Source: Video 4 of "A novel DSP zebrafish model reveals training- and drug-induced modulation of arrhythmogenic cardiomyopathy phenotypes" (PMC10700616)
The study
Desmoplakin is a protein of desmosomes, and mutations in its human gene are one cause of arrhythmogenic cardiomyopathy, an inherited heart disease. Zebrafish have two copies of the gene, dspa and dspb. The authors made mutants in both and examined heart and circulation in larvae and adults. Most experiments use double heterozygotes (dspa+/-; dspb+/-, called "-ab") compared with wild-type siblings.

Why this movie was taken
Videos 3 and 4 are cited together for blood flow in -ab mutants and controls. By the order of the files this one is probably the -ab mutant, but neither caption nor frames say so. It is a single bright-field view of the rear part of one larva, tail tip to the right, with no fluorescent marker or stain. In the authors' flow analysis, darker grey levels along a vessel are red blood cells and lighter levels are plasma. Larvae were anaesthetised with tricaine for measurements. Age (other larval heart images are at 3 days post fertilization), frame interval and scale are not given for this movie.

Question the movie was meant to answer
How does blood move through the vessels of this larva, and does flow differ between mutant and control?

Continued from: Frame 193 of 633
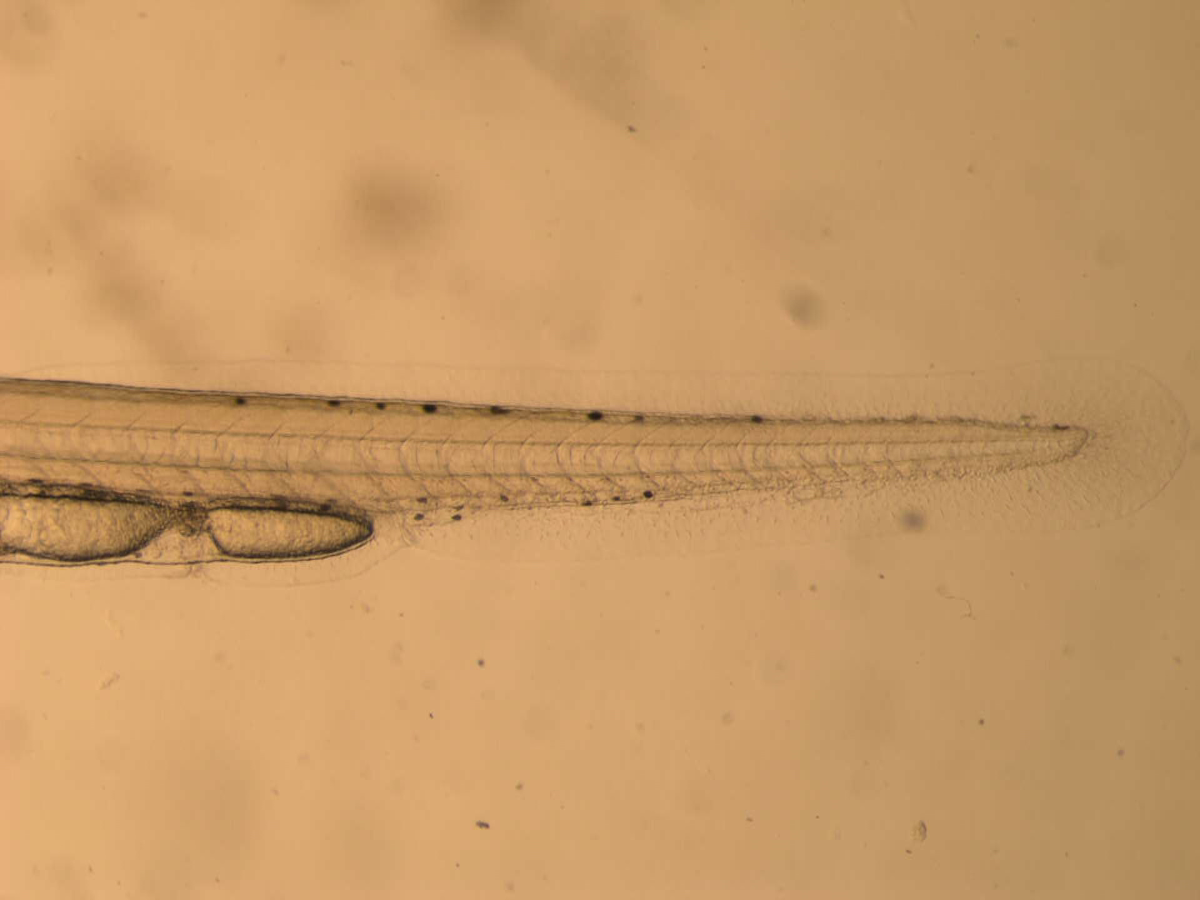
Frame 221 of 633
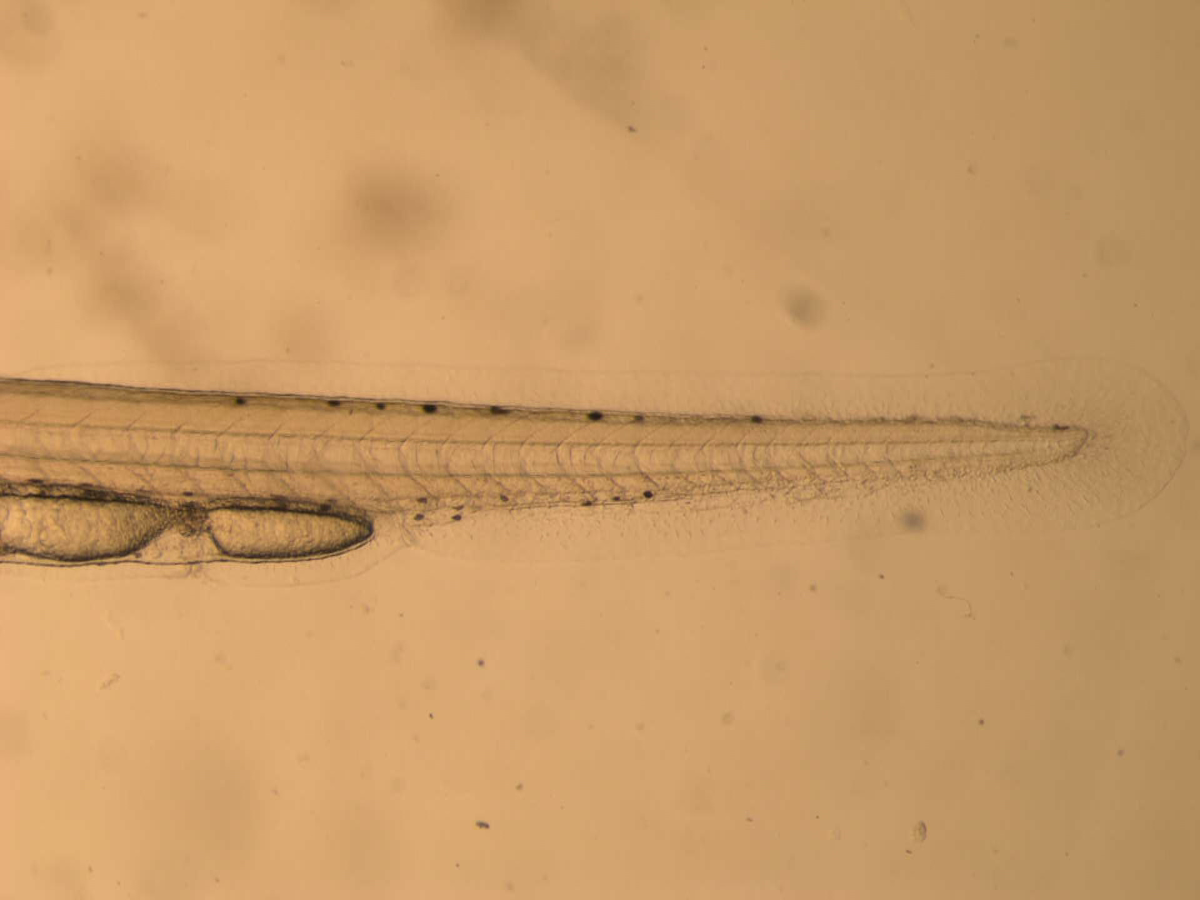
The dense train of red cells moves on down the caudal artery, its leading edge reaching about nine myotomes beyond the yolk by the end of this stretch, after two or three more beats. Beyond that edge the artery still carries scattered cells in plasma.

The ventral tail behind the yolk has an irregular, granular texture, most obvious toward the tail end. This is probably the caudal vein plexus with the blood-forming tissue around it, where larval zebrafish house blood stem and progenitor cells between branching venous channels. Most of that grain stays fixed, so it is tissue, but red cells thread headward through it along defined channels. Part way along the tail the vein splits into an upper and a lower channel for about two myotomes and then rejoins. Cells pass through the upper channel briskly and through the lower one more slowly, some pausing, so venous return is shared unequally. No part of the plexus is swollen. The trunk muscle stays relaxed.

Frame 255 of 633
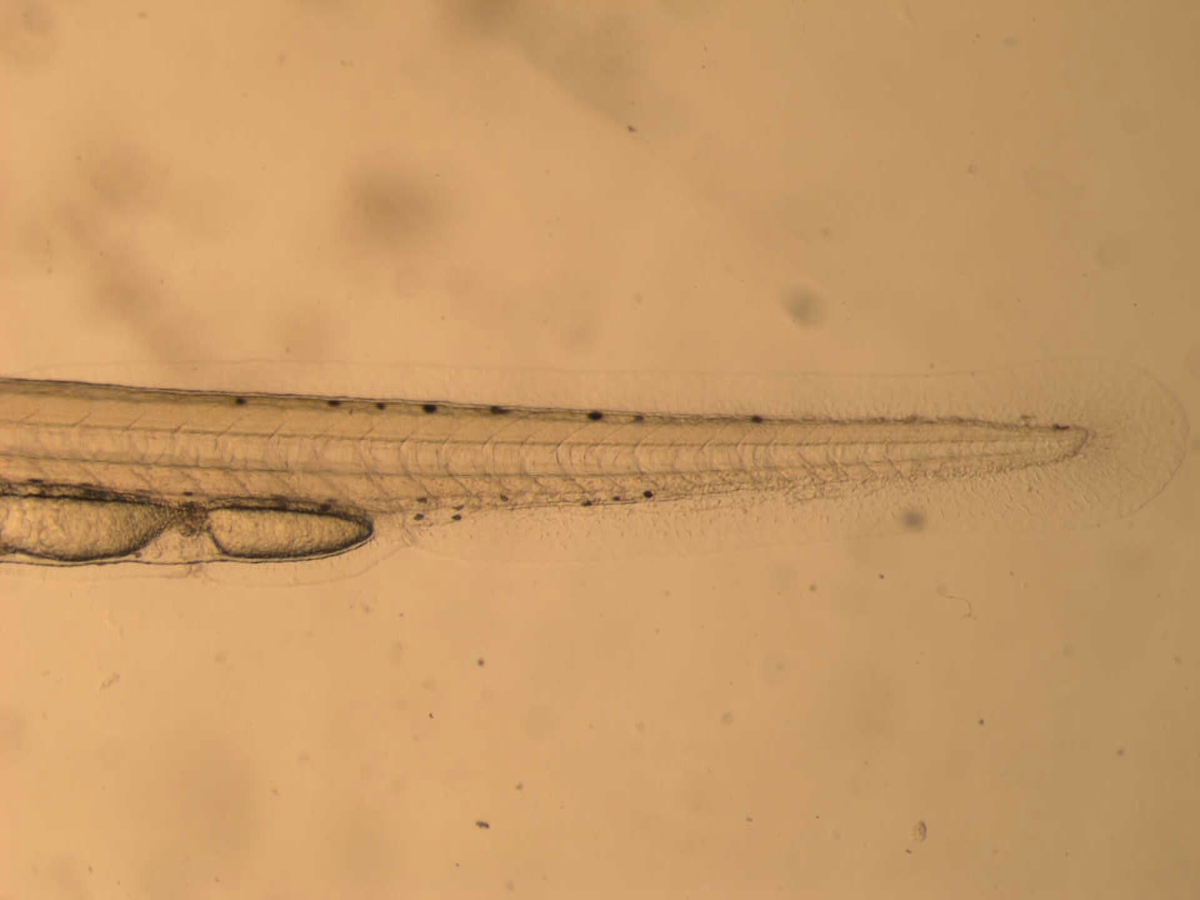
Red cells in the caudal artery keep advancing tailward with each beat, covering about a myotome and a half over these 34 frames, and the leading edge of the dense train is now about ten myotomes beyond the yolk. Single cells can be followed from one frame to the next because each beat carries them only about half a myotome. The pulse continues at about one surge every 11 frames, with slowing between surges but no reversal.

Returning cells move headward in the caudal vein somewhat more slowly and more smoothly than the arterial cells. The vein near the yolk, crowded earlier, is beginning to thin out as its cells pass forward into the posterior cardinal vein. A few cells in side channels linger and then move on, which argues against a fixed clot there. The trunk muscle stays relaxed, and the effect of desmoplakin dosage cannot be judged from one larva.

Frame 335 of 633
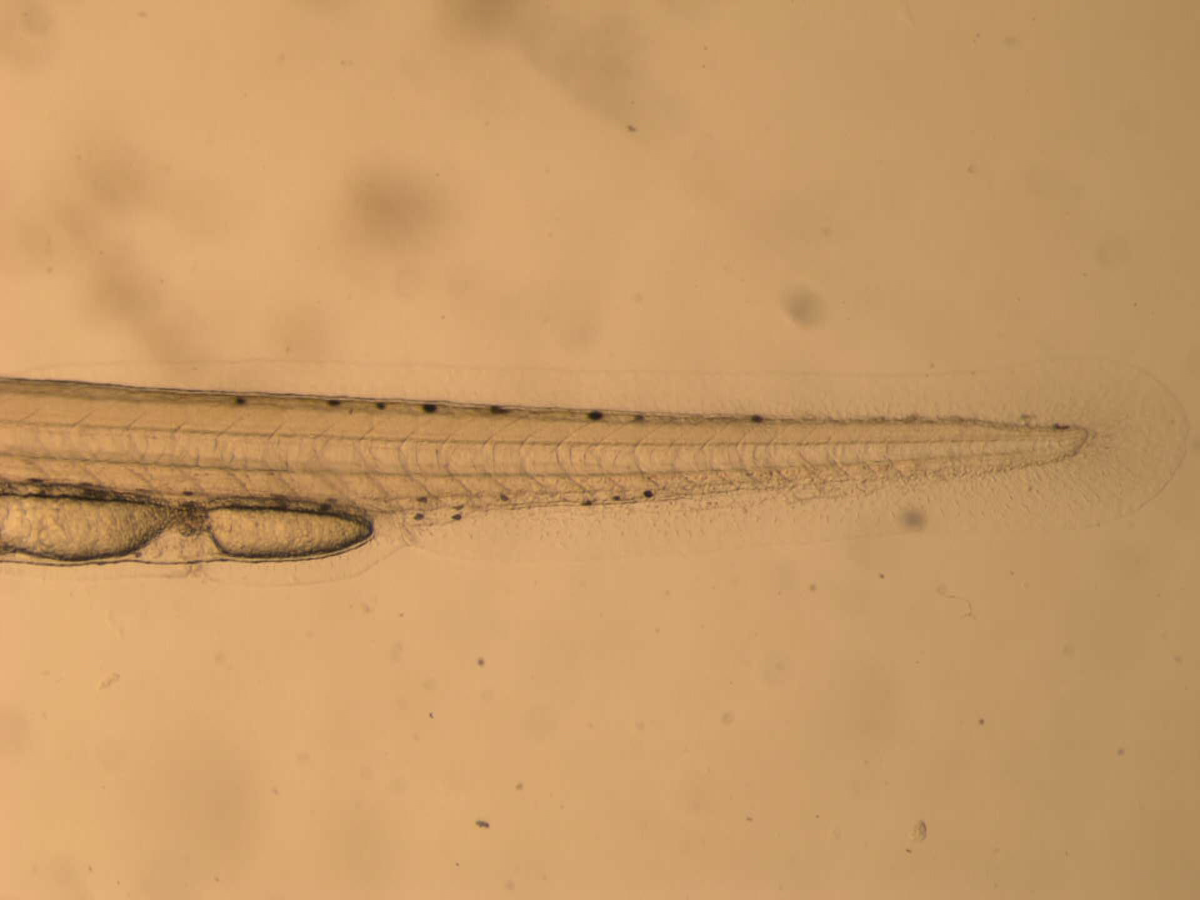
The dense train of red cells sweeps through most of the remaining caudal artery, its leading edge ending about two myotomes short of the place where the artery turns back into the vein. The distal artery darkens and becomes grainier in sequence from yolk to tail, which marks arriving cells rather than a change in the tissue. Arterial flow is a little faster than at the start, roughly a myotome every 21 frames, across seven or eight regular beats. Venous return quickens slightly too.

Nearer the tail end, the vein still receives the earlier, cell-poor blood, because the train has not yet turned. The melanophores along both margins keep their compact shape. In zebrafish these cells move pigment granules inward or outward over minutes in response to light and hormones, so a much shorter recording would be expected to show little change, and pigment is not what darkens the vessel. The trunk stays relaxed.

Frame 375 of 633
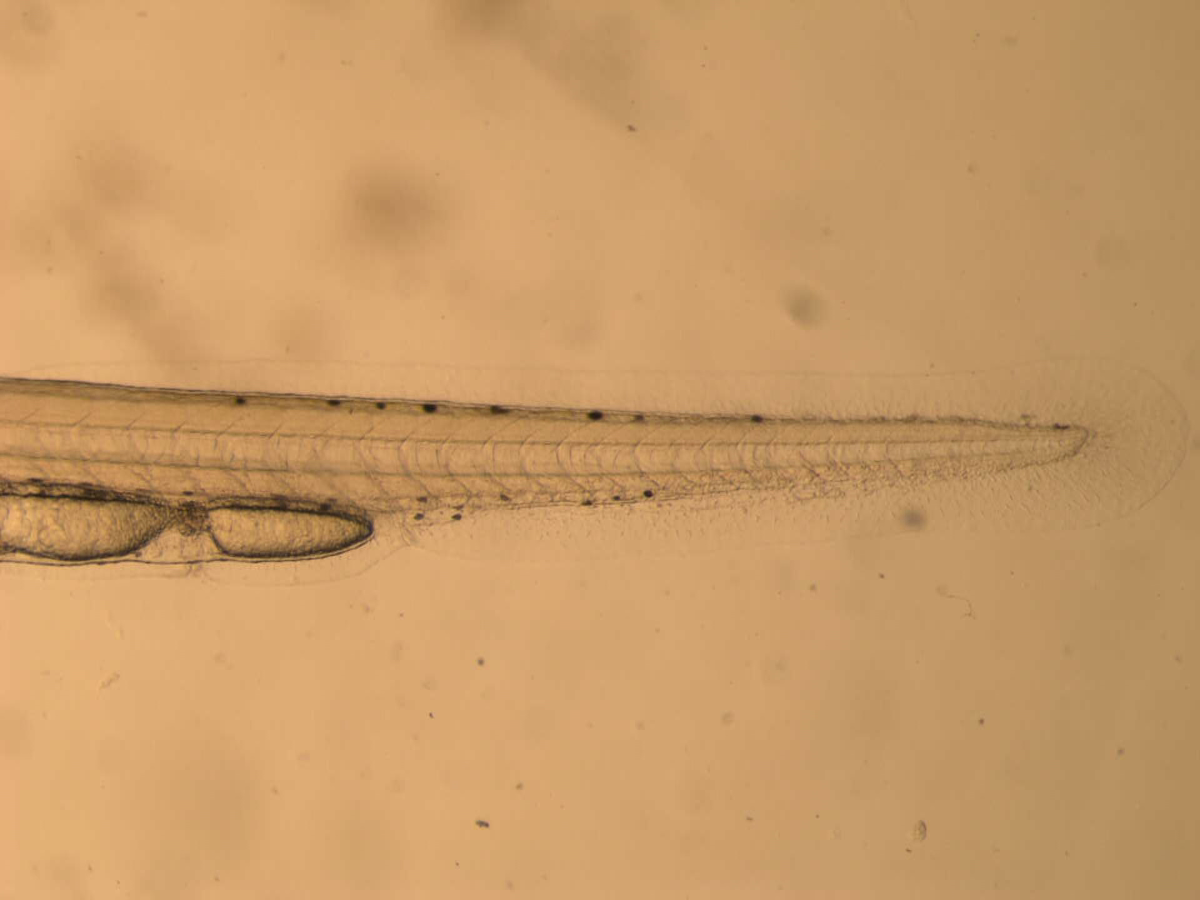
The dense train of red cells reaches the far end of the caudal artery and begins to turn into the vein, about two myotomes short of the tail tip. By frame 375 the whole length of the artery behind the yolk is filled with closely spaced cells, and the first of the packed cells are entering the start of the venous return. From the yolk end to this turn the leading edge has taken about 320 frames, some 30 heartbeats.

Where the vein splits part way along the tail, cells in the lower channel slow almost to a standstill while those in the upper channel keep moving headward. This is local: the upper channel offers an easier route, and cells crowding or squeezing through the narrow lower one could raise its resistance further. The arterial pulse remains regular, and the trunk muscle stays relaxed. The change in grain at the tail end is therefore arriving blood.

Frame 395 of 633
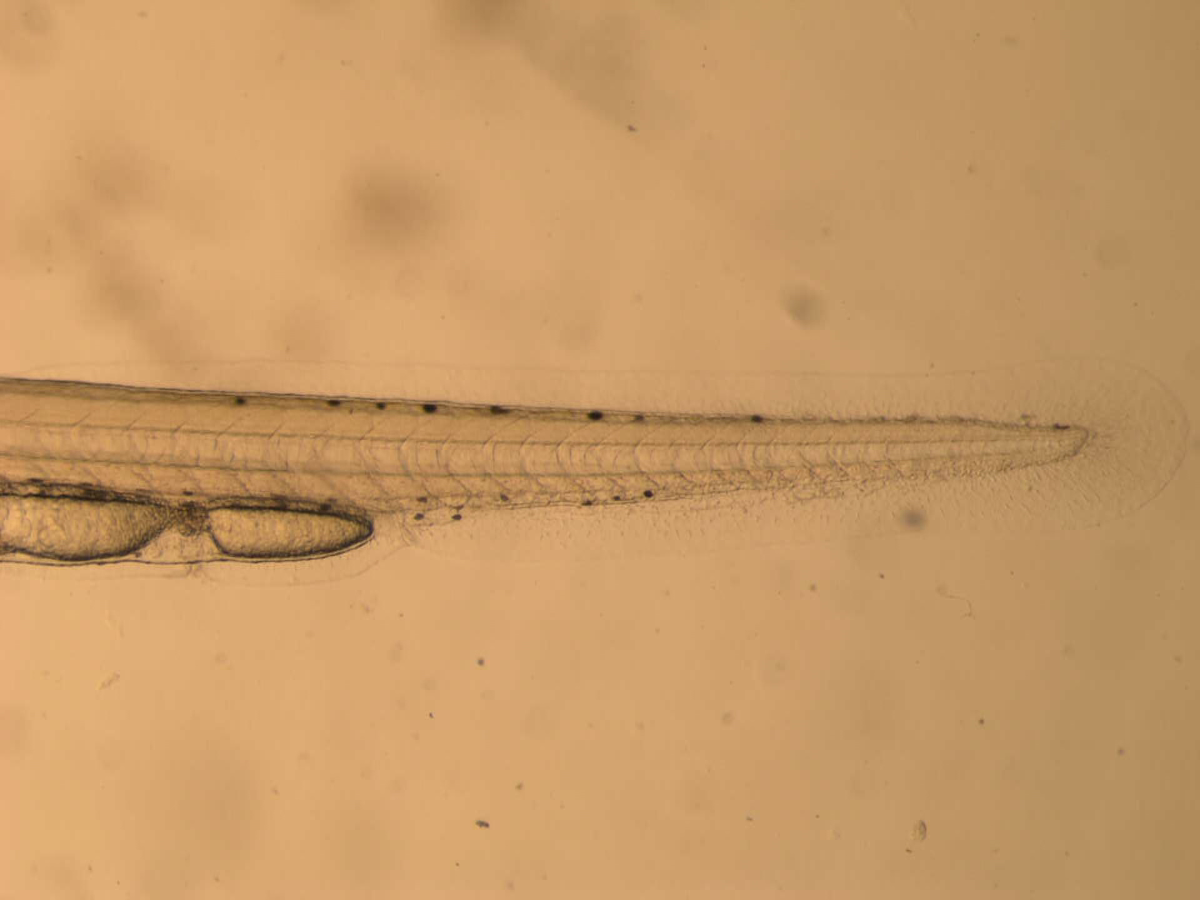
About two heartbeats pass, and packed red cells continue round the turn from the caudal artery into the start of the caudal vein. Arterial cells surge tailward with each beat and slow between, without moving backward. A to-and-fro slosh, as can occur when a larval heart pumps poorly or its valves leak, is absent here; the advance over these frames is somewhat slower than just before, but stays well within the range seen earlier.

In the split part of the vein, cells in the lower channel still barely move, while the upper channel carries its cells on headward. Blood thus bypasses the slow channel rather than backing up behind it. Venous return is slower and smoother than arterial flow, as in other zebrafish larvae. The trunk muscle stays relaxed. None of this separates a mutant from a control without matched larvae.

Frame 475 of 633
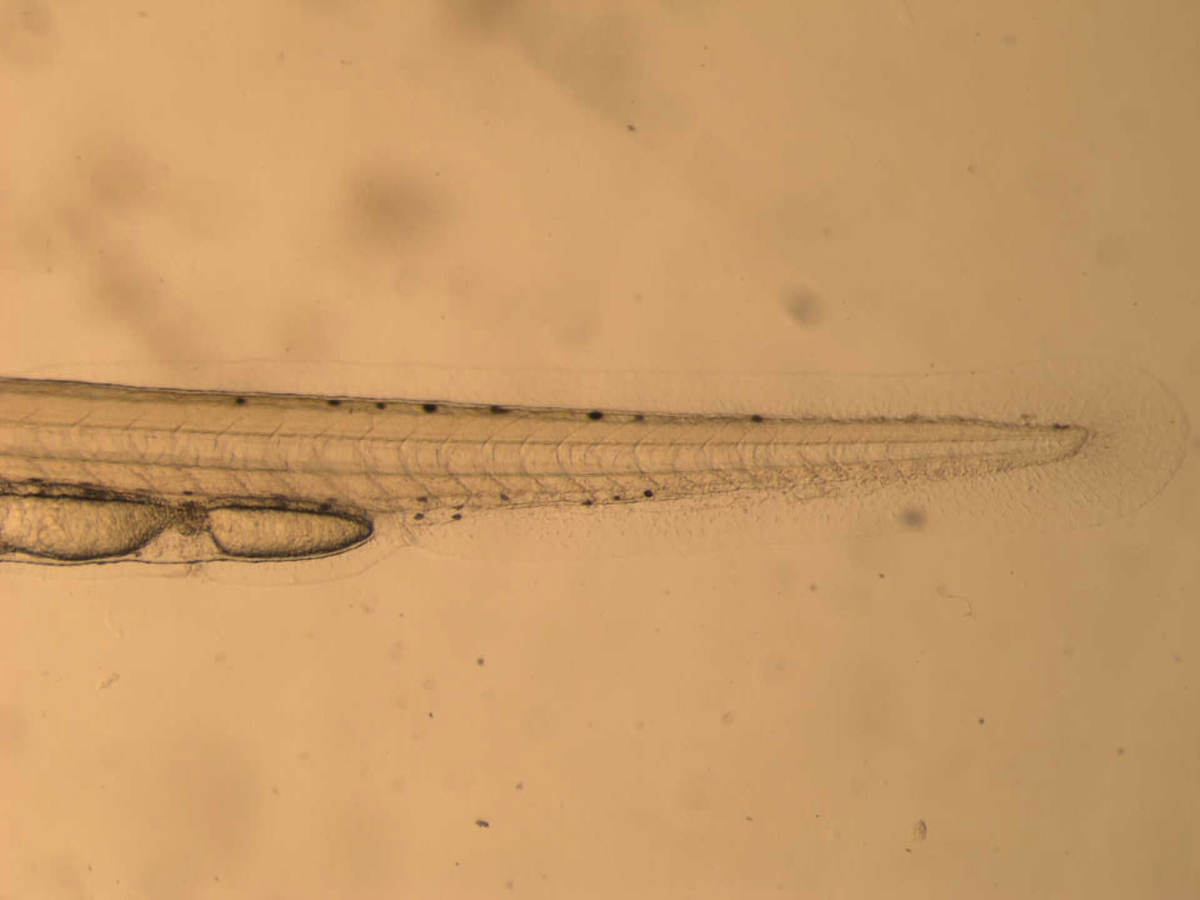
The cell-rich blood that turned at the tail end now works its way back headward: the distal caudal vein fills with closely spaced red cells, and by the end of this stretch they stream through the upper channel of the split vein. The lower channel stays nearly stalled. The artery remains filled along its length and keeps its regular surge, about seven beats over these 80 frames. So the same red cells that darkened the artery now darken the vein, in the order that circulation predicts. The trunk muscle stays relaxed.

The skin offers a second, limited view of desmosome function. Desmoplakin also ties keratin filaments to desmosomes in the epidermis, and in other animals its severe loss makes skin fragile. Here the fin fold keeps a continuous margin with no obvious blister or tear, so gross skin fragility is not apparent in this larva. That would be compatible with a control or with partial desmoplakin loss, and it says nothing direct about the heart, where repeated contraction loads the junctions differently.

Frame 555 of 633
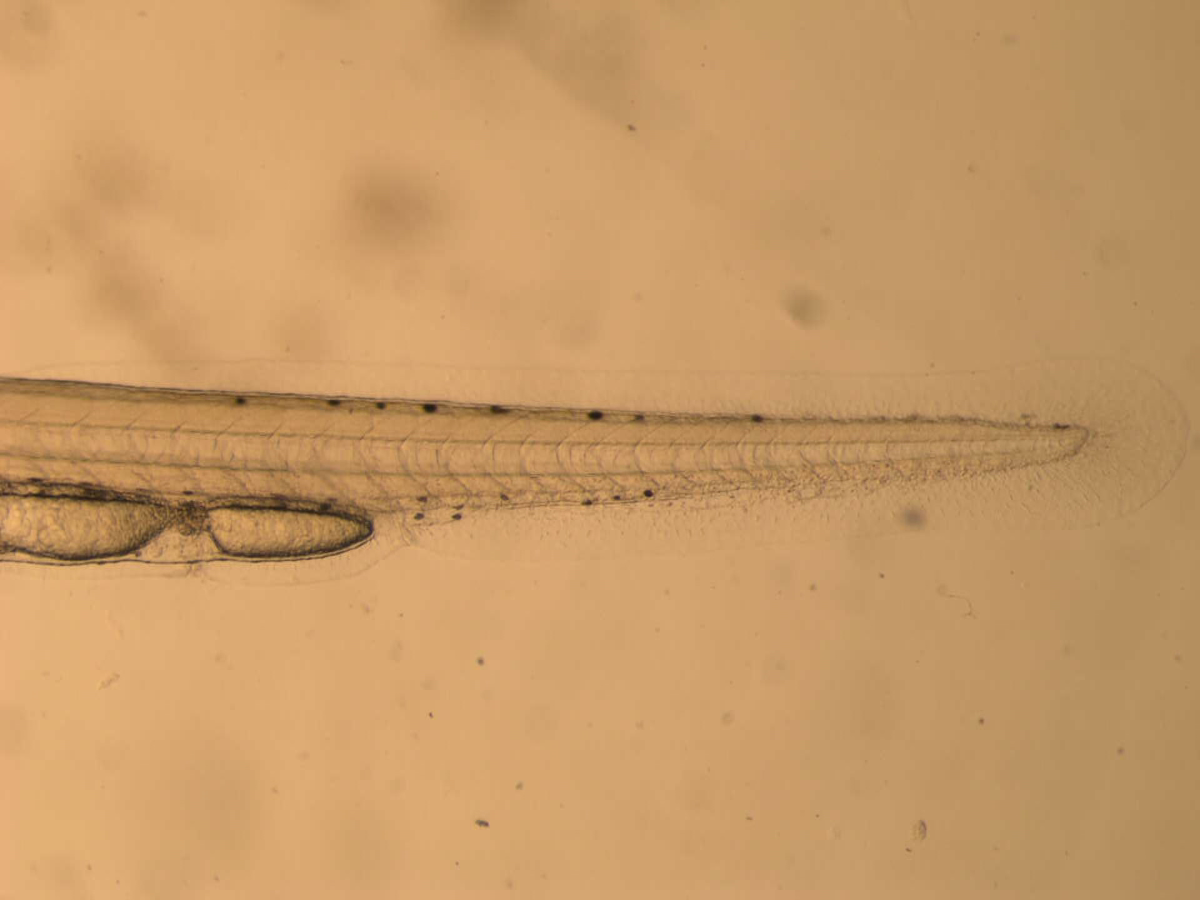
Cell-rich blood advances further headward, past the split in the caudal vein and into its middle stretch, where red cells become more numerous than before. In the lower channel of the split the stalled cells begin to move again from about frame 490, and fresh cells follow them, so the stall was a temporary obstruction or low-pressure lull and not a permanent clot. Arterial surges continue at the same interval.

Much of the tail circuit now holds more red cells than at the start, while the part of the vein nearest the yolk has thinned. This is a shift of cells around the loop, driven by delivery of a cell-rich train, and does not mean that blood is pooling: the cells keep moving in both vessels. A heart beating weakly but regularly could do this as well as a strong one, because lower output lowers delivery and return together. The trunk muscle stays relaxed and both yolk parts keep their places.

